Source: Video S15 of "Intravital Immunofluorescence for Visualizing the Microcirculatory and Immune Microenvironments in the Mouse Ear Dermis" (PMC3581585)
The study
The authors surgically expose the dorsal ear dermis of living, anaesthetised mice (BALB/c unless otherwise noted), stain it with antibodies while alive, and film immune cells and vessels with a wide-field fluorescence stereomicroscope, which gives no optical sectioning in depth.

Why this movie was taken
It is one of a set comparing different kinds of leukocytes in the skin. Mouse peritoneal macrophages were stimulated in culture with 1 µg/ml LPS for about 24 h, labelled for CD11b (shown green), and pipetted onto the exposed ear. After 30 min, unattached cells were washed off with ascorbate-Ringer's buffer and imaging followed. Blood and lymphatic vessels were stained beforehand for PECAM-1 (CD31, shown red). The colours are display colours and need not match the dyes. Single panel; the printed clock (h:min:s) runs from 18:45:58 to 20:36:59, about 111 min over 112 frames, so about 1 min apart. Scale bar 100 µm.

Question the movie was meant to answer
How do LPS-stimulated macrophages placed on living dermis behave over about two hours, in position and in shape?

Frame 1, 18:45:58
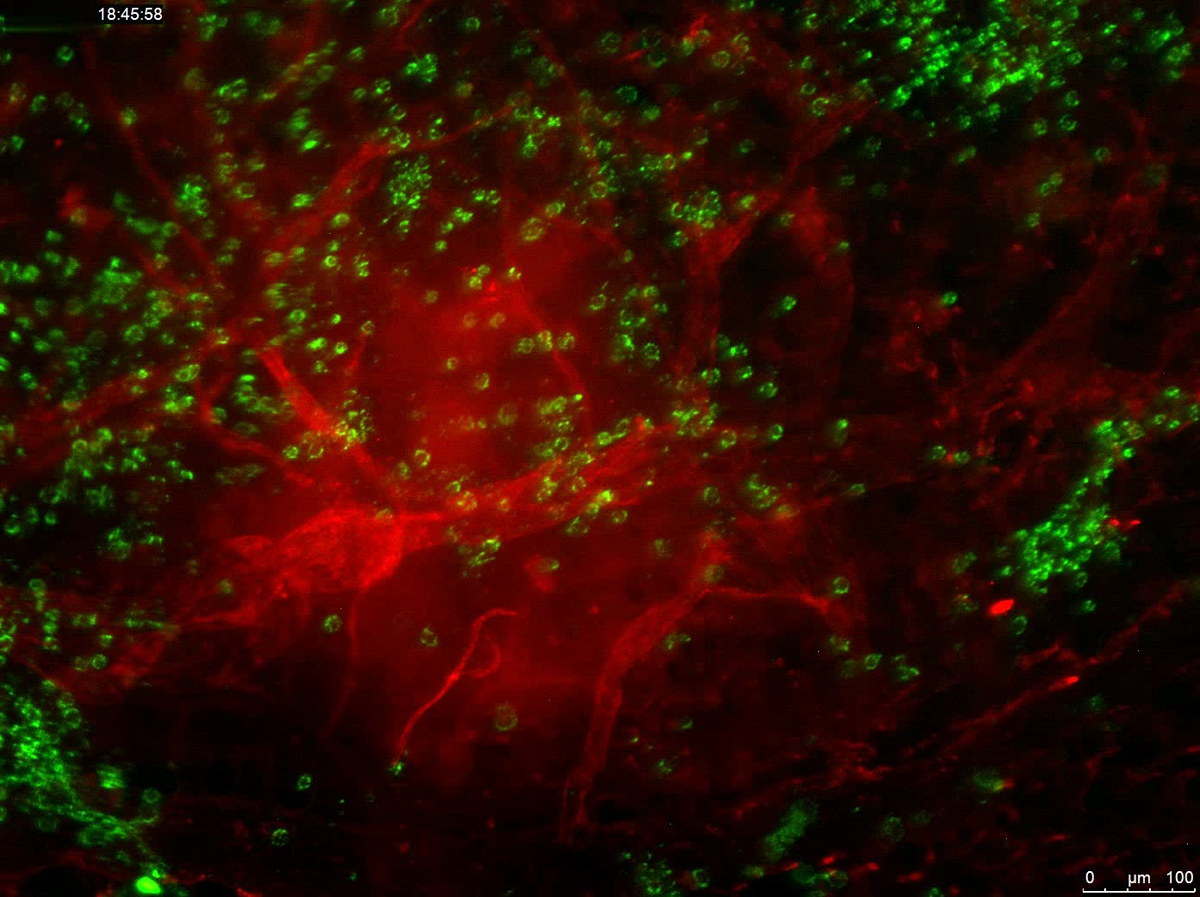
The system is living mouse ear dermis, a collagen-rich matrix threaded by blood and lymphatic vessels, now seeded with activated macrophages. PECAM-1, an adhesion protein concentrated where endothelial cells join, outlines the vessels: branching tubes, a slender looped vessel probably of capillary size, and a wide, bulbous segment that could be a lymphatic or a dilated venule. The macrophages carry CD11b, the alpha chain of the integrin Mac-1, which binds ICAM-1, fibrinogen and complement fragments. LPS acts through TLR4, and in culture it typically makes macrophages inflammatory, adhesive and spread. These cells were laid on the exposed tissue rather than recruited from blood, so the experiment asks whether, once attached, they migrate, spread or stay put.

At this point the macrophages have attached firmly enough to survive washing, but most remain compact. They appear as rounded, patchy rings about 15 µm across, as expected for antibody on the cell surface, and few show obvious long protrusions. Many sit singly; others form dense clusters, perhaps from settling in hollows or sticking to one another. Some overlie vessels, but without depth sectioning that does not establish contact with endothelium. Motility cannot be judged from one frame.

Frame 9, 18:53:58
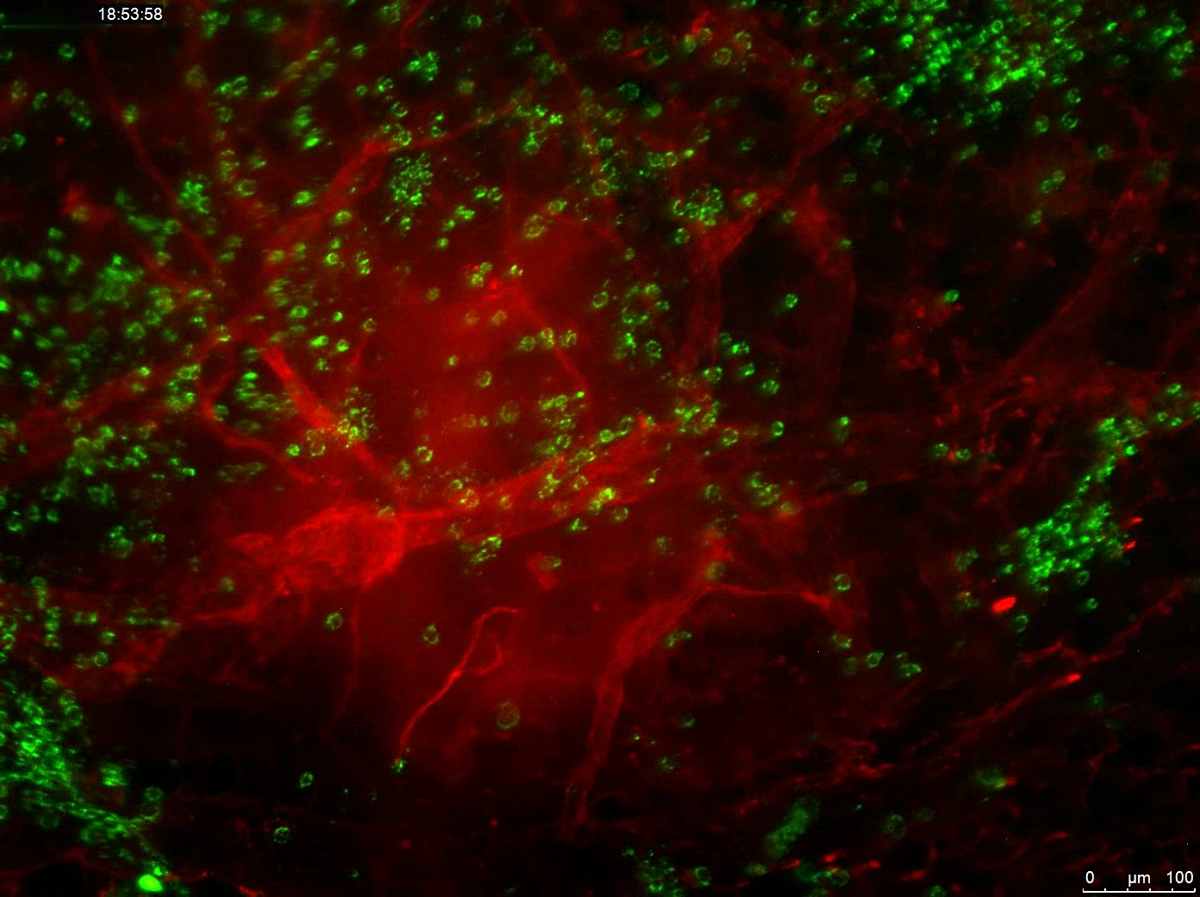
The macrophages are holding their places on the dermis while a different cell crawls out from among them. Over eight minutes, singles, short rows and dense clusters keep their arrangement relative to the PECAM-1-stained vessels. The shift of about 3 µm is shared by cells and vessels, so the tissue moved rather than the macrophages. Macrophages are usually slow, about 1 µm/min or less, so slow migration is not yet excluded.

The exception is a small PECAM-1-channel body at the edge of the dense macrophage cluster. It slips through that edge and emerges on the outer side, ending about 25 µm from its start after a winding path near 50 µm, while a similar bright body beside it stays put. Leukocytes as well as endothelium carry PECAM-1, so this is probably a host leukocyte moving through the seeded tissue.

The macrophages stay rounded, with no clear spreading or polarised front, although thin lamellipodia carrying little CD11b could go unseen. Slowly turning-over integrin adhesions would favour staying put. A missing chemoattractant gradient, interference from the anti-CD11b antibody, or poor cell health could give the same result.

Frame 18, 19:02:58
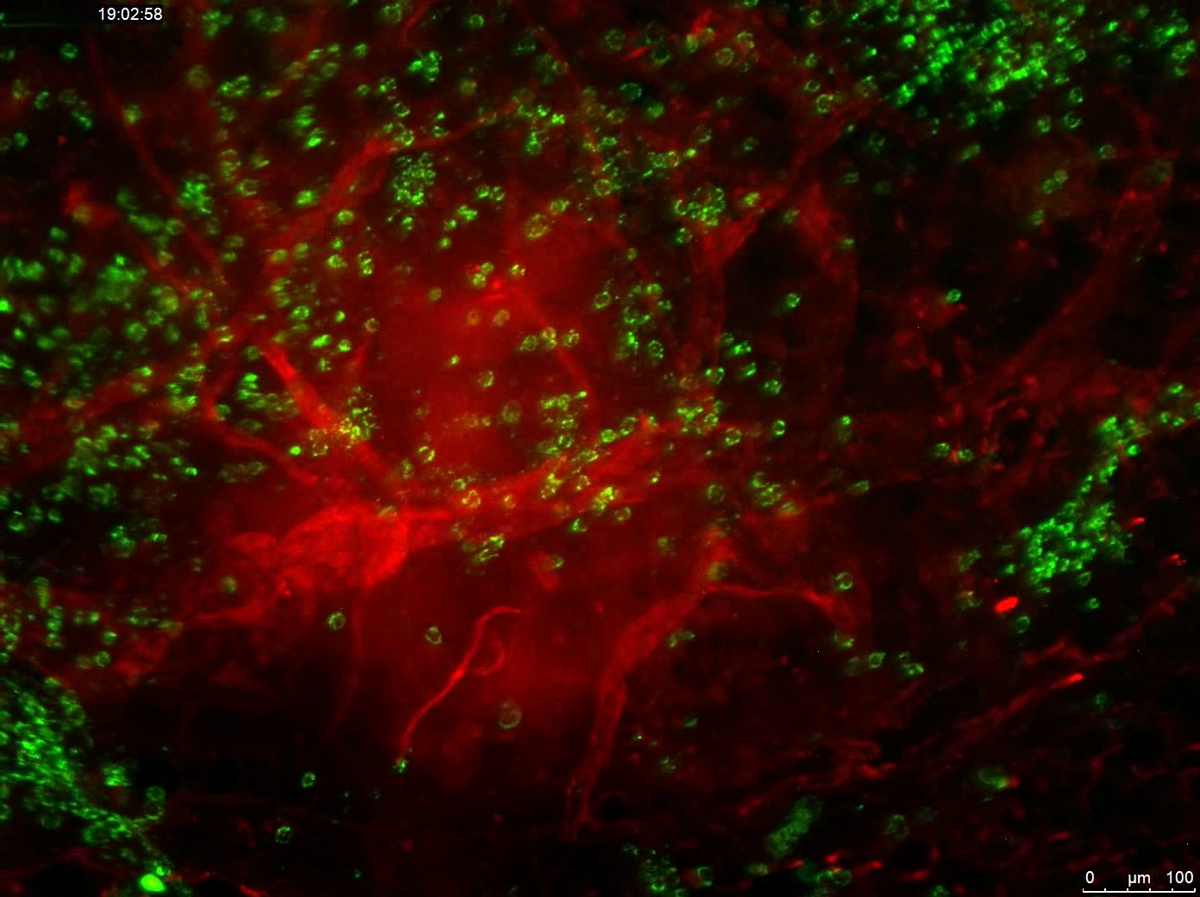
The macrophages remain anchored, while the probable host leukocyte that left the dense cluster keeps crawling away from it. Its PECAM-1-channel body covers about 40 µm net in nine minutes, at roughly 5 µm/min and with no long halt, so the exposed dermis supports amoeboid movement. Recognisable macrophage singles, pairs and clusters keep their spacing, including those overlying the vessels. A cell crawling steadily at 1 µm/min would have moved about its own diameter since filming began, so sustained migration even at that speed looks unlikely for the cells that can be followed.

One macrophage does change. At the end of a small group beside the short straight vessel near the bulbous segment, its CD11b ring closes into a compact bright spot without leaving its place. Contraction or rounding of the cell, clustering of antibody-bound CD11b, or early death could each do this, and the label alone cannot tell them apart. The others keep patchy rims, with no consistent elongation and no gathering of the marker at one pole. Clusters neither disperse nor draw in neighbours, giving no sign of attraction between macrophages.

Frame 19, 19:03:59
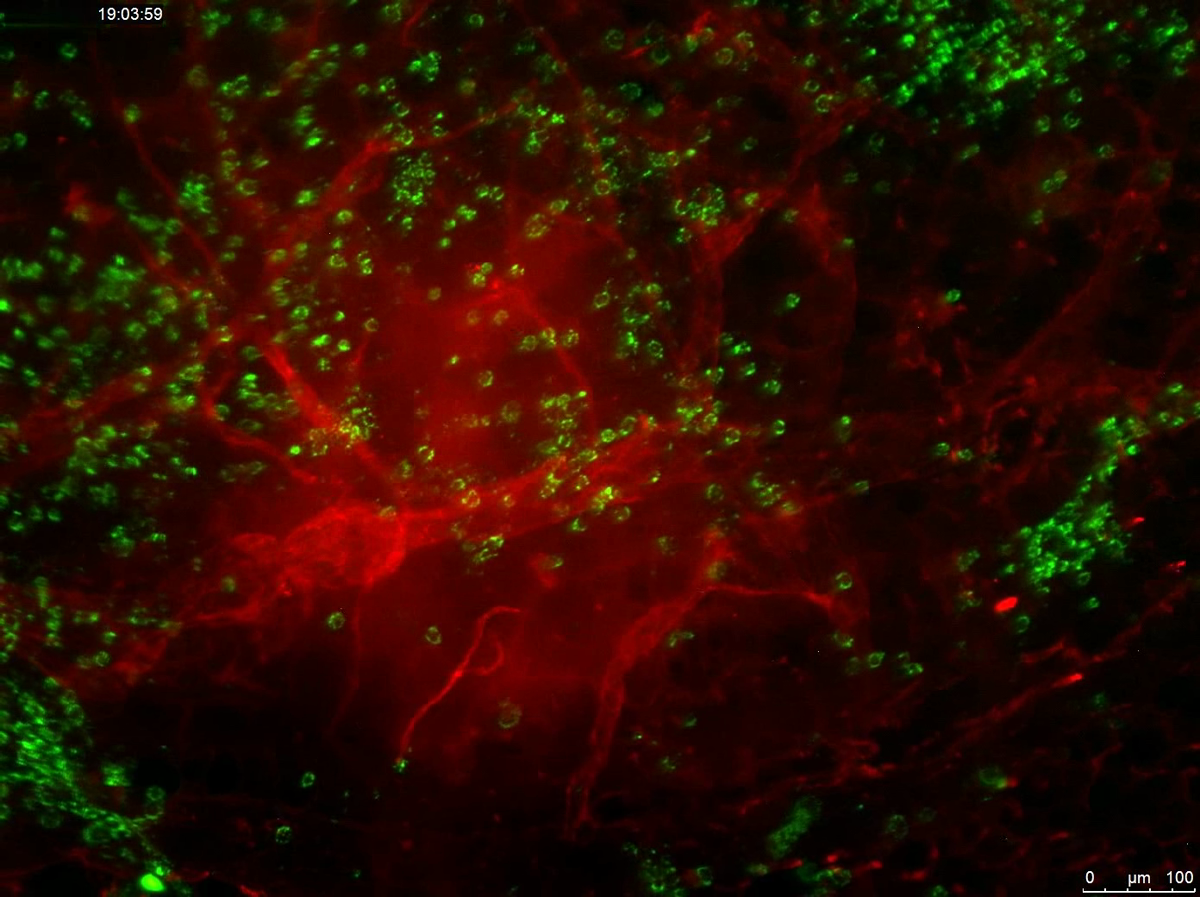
The macrophages did not visibly change over this minute, while the probable host leukocyte moved on by about 9 µm beyond the dense cluster. The same macrophage singles, pairs and clusters sit at the same points along the PECAM-1-stained vessels, and their CD11b rims keep the same patchy outline. One minute is too short to test slow crawling, but it is a useful window for faster behaviour: the leukocyte's step is easily seen, and nothing similar occurs in the labelled cells. Membrane ruffles and blebs commonly form and retract within a minute or so, and none large enough to deform a macrophage's labelled outline appears here. Macrophages held by stable adhesions, with little net protrusion, would look like this, although fine ruffles or thin CD11b-poor lamellipodia would escape detection at this resolution.

The vessels also keep their calibre and branching, so there is no sign of constriction or dilation. The diffuse PECAM-1-channel haze between them shifts slightly, but out-of-focus light and video compression can explain this, so it is not evidence of vascular leak.

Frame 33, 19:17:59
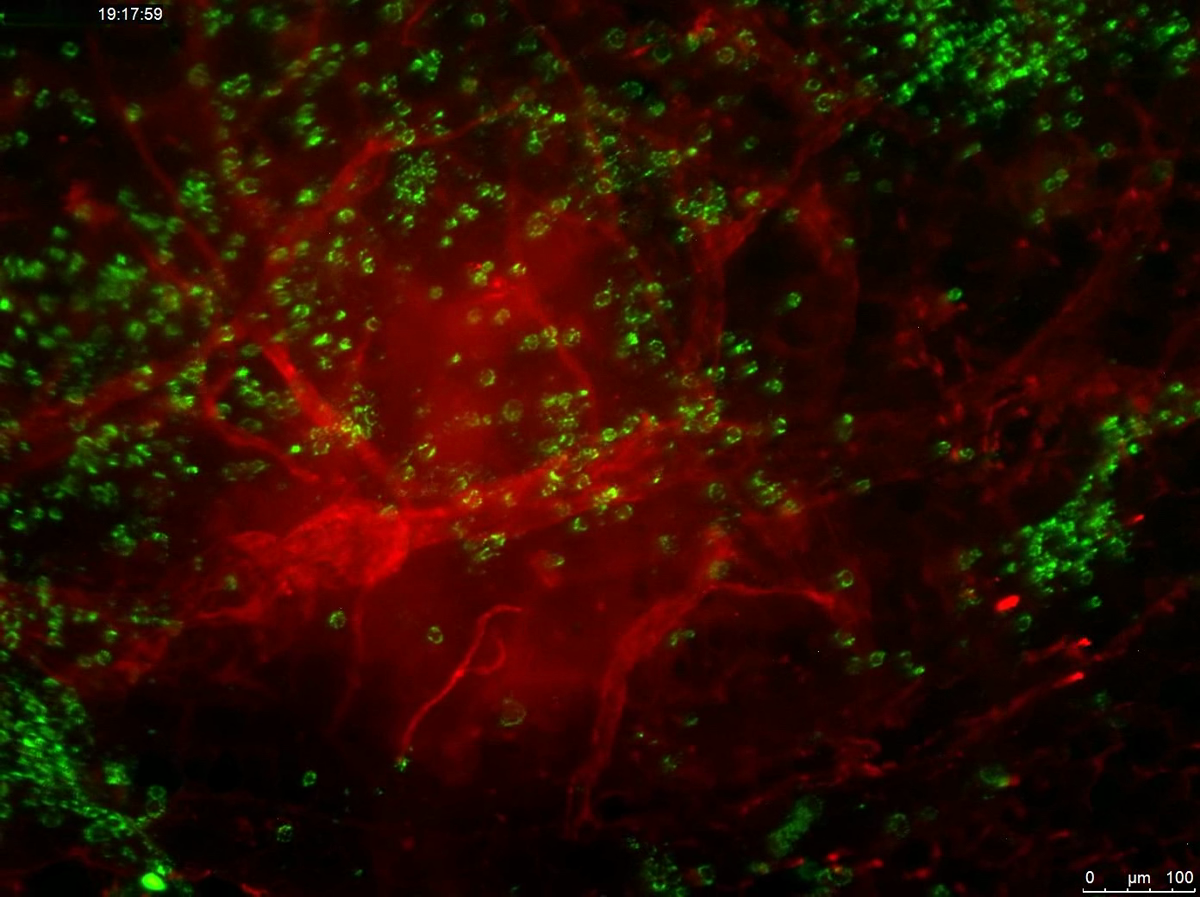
The macrophages remain anchored, while the probable host leukocyte turns back and crosses the tissue below the dense cluster. Its PECAM-1-channel body travels about 115 µm net along a path near 150 µm in 14 minutes, averaging about 11 µm/min, roughly twice its earlier speed, then turns sharply near the end. Neighbouring vessels and macrophages hold still, so neither tissue drift nor a shared current explains it. Neutrophils carry PECAM-1 too, gathered at the rear of the crawling cell (PMC10431918), and so do monocytes. A neutrophil is the likeliest identity at this speed, though no marker here confirms it.

This cell acts as an internal control: the exposed dermis supports fast amoeboid crawling. Immobility is therefore more likely a property of the macrophages, such as strong integrin adhesion with little polarity, or poor health. In other work, classically activated mouse macrophages adhered more strongly and migrated less through three-dimensional fibrin than alternatively activated ones (PMC6262406). The leukocyte overlaps a single macrophage for two or three minutes and leaves, without visibly moving or reshaping it. Almost all CD11b-labelled cells stay round after 32 minutes.

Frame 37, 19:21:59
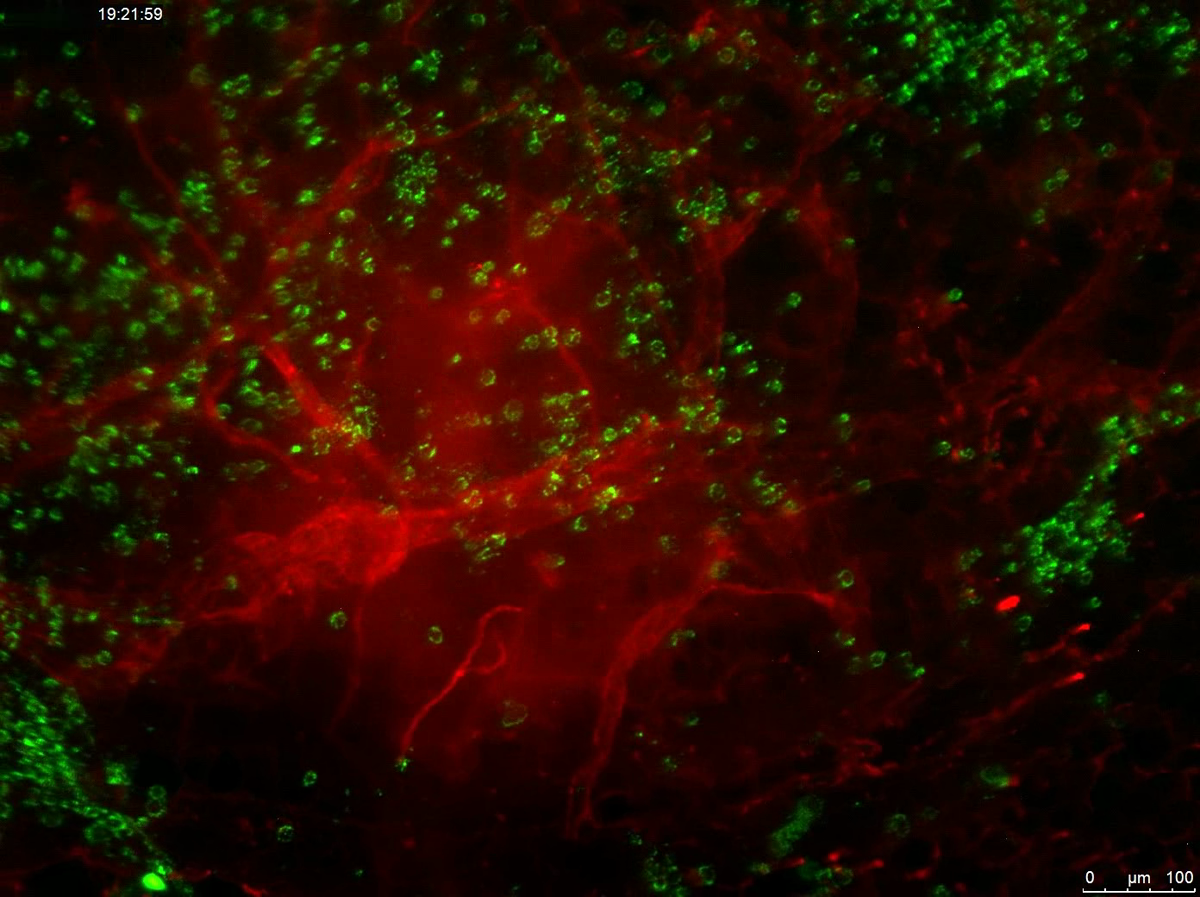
The macrophages remain anchored and rounded, while the probable host leukocyte has given up its run and begun to move locally. Its PECAM-1-channel body advances, then doubles back, and ends only about 15 µm from where it was four minutes ago, beside a thin vessel segment below the dense cluster. Leukocytes in other tissues often alternate runs with local turning. An amoeboid cell that loses one dominant front before another is established would do this, as would one deflected by matrix or by the vessel wall.

Two other PECAM-1-channel bodies nearby give a fixed frame: the brightest, beside a single macrophage, and a smaller one at the end of a vessel both hold their positions. They could be arrested leukocytes or stained vessel fragments. The leukocyte's slowing near macrophages does not show that the macrophages are stopping it.

CD11b-labelled singles, rows and clusters keep the same places relative to the vessels, and none develops a clear leading edge. After 36 minutes this continues to favour stable adhesion without polarity, or poor health. The vessels keep their calibre, and slight changes in haze are within focus and exposure variation.

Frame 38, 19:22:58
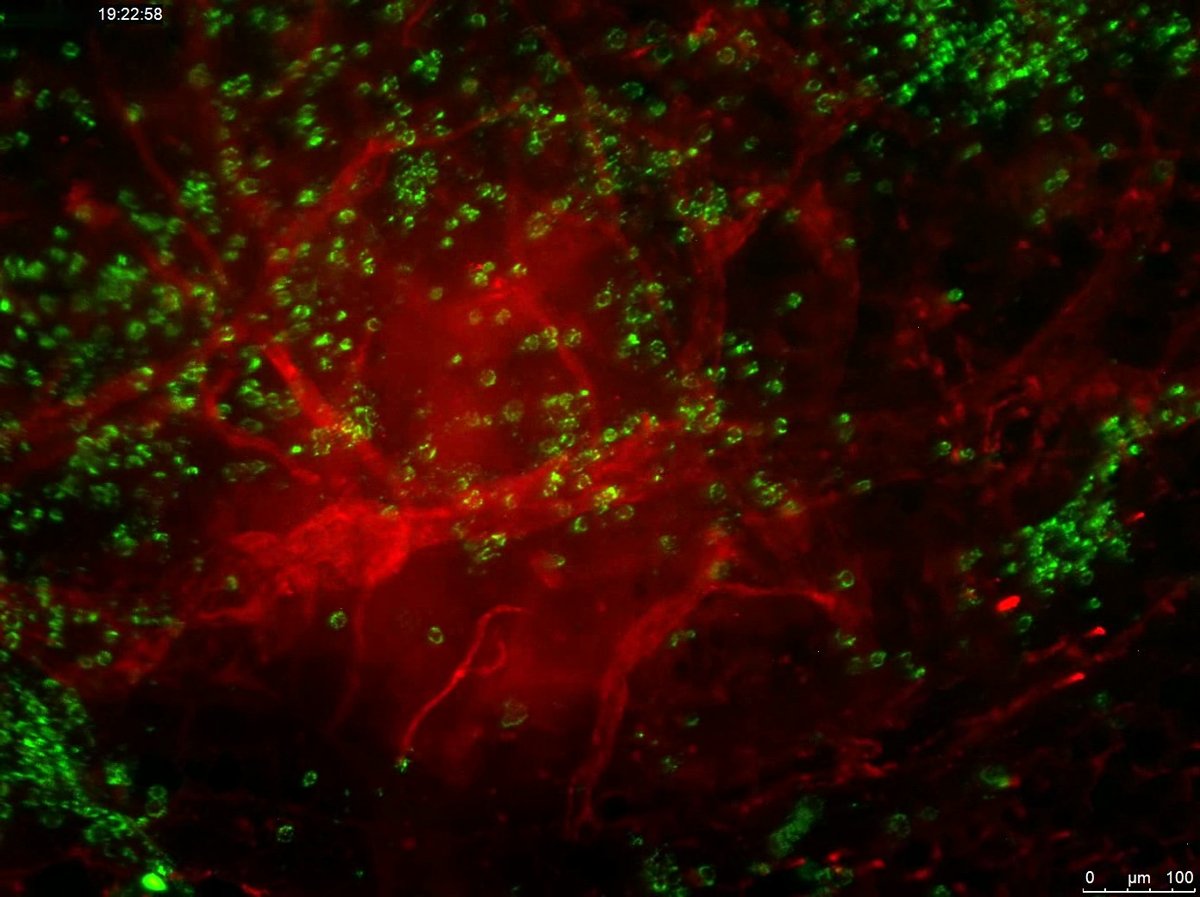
The macrophages stay anchored and rounded over this minute, while the probable host leukocyte takes a fast step below the dense cluster. Its PECAM-1-channel body moves about 14 µm, away from the bright body beside the single macrophage and at a nearly constant distance from its stationary neighbour. Neither of those bodies moves, so tissue drift cannot explain the step. That matches or exceeds its average speed during the earlier run and fits stop-and-go amoeboid movement, in which actin-driven protrusion and rear contraction alternate with pauses. One step cannot show whether a sustained run has begun.

Between the vessels, CD11b-labelled singles and clusters keep their spacing and patchy rims, with no new protrusion. The bulbous vessel and its surroundings look slightly brighter and softer without a clear change in calibre, which focus could explain, so this is not evidence of leak or dilation.

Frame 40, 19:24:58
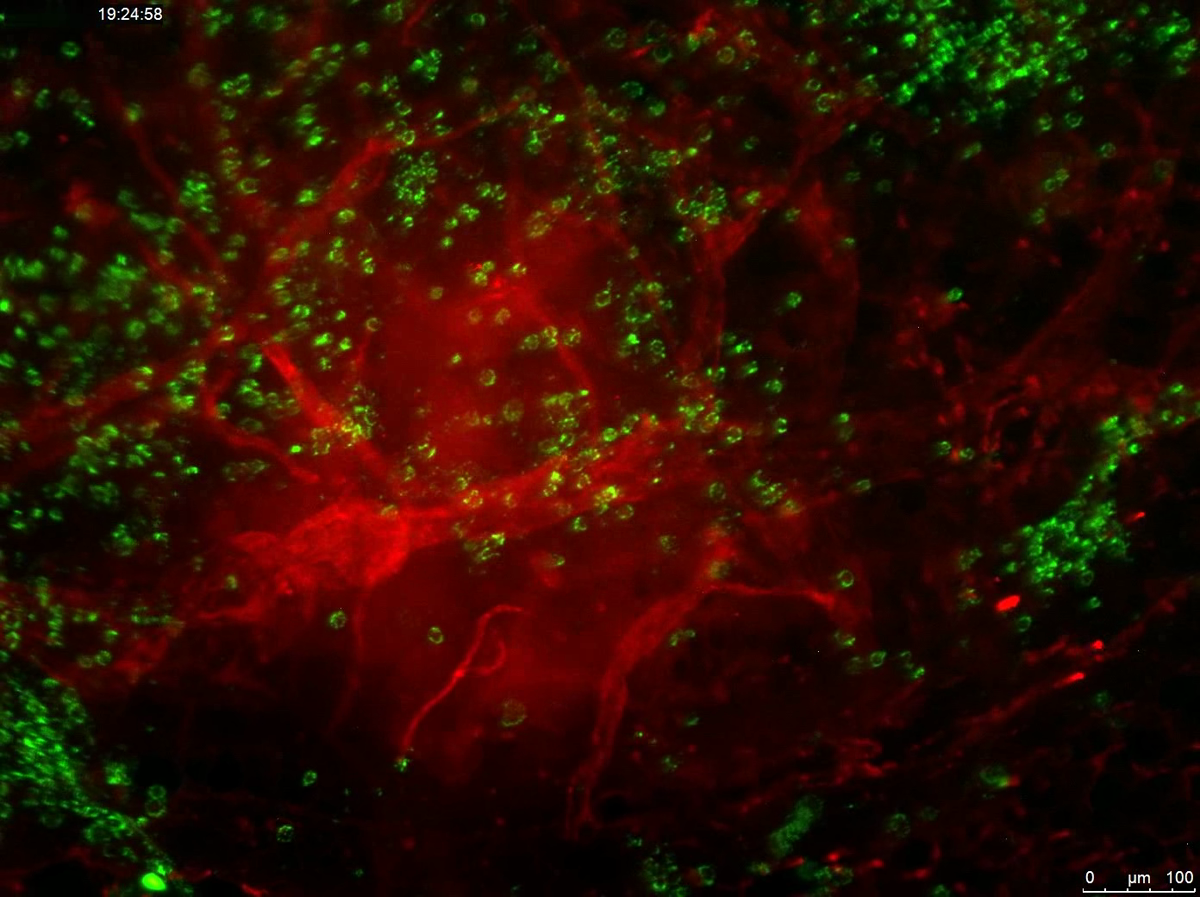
The probable host leukocyte near the dense macrophage cluster has not continued its last step as a run. In the first minute its PECAM-1-channel body shifts only about 5 µm. In the second it turns through roughly a right angle and moves about 13 µm, which brings it some 10 µm closer to its stationary neighbour. A near-pause followed by a departure in a new direction fits an amoeboid cell that loses one actin-rich front and builds another, as neutrophils and monocytes do when searching without a strong gradient. Because it turns aside rather than retracing its last step, simple elastic recoil to a tether is a less likely explanation. The bright body beside the single macrophage stays put, so tissue drift is not the cause.

The macrophages keep their positions and almost all keep rounded CD11b rims at 39 minutes. Nearby motility does not prompt them to spread or polarise, and the vessels keep their calibre.

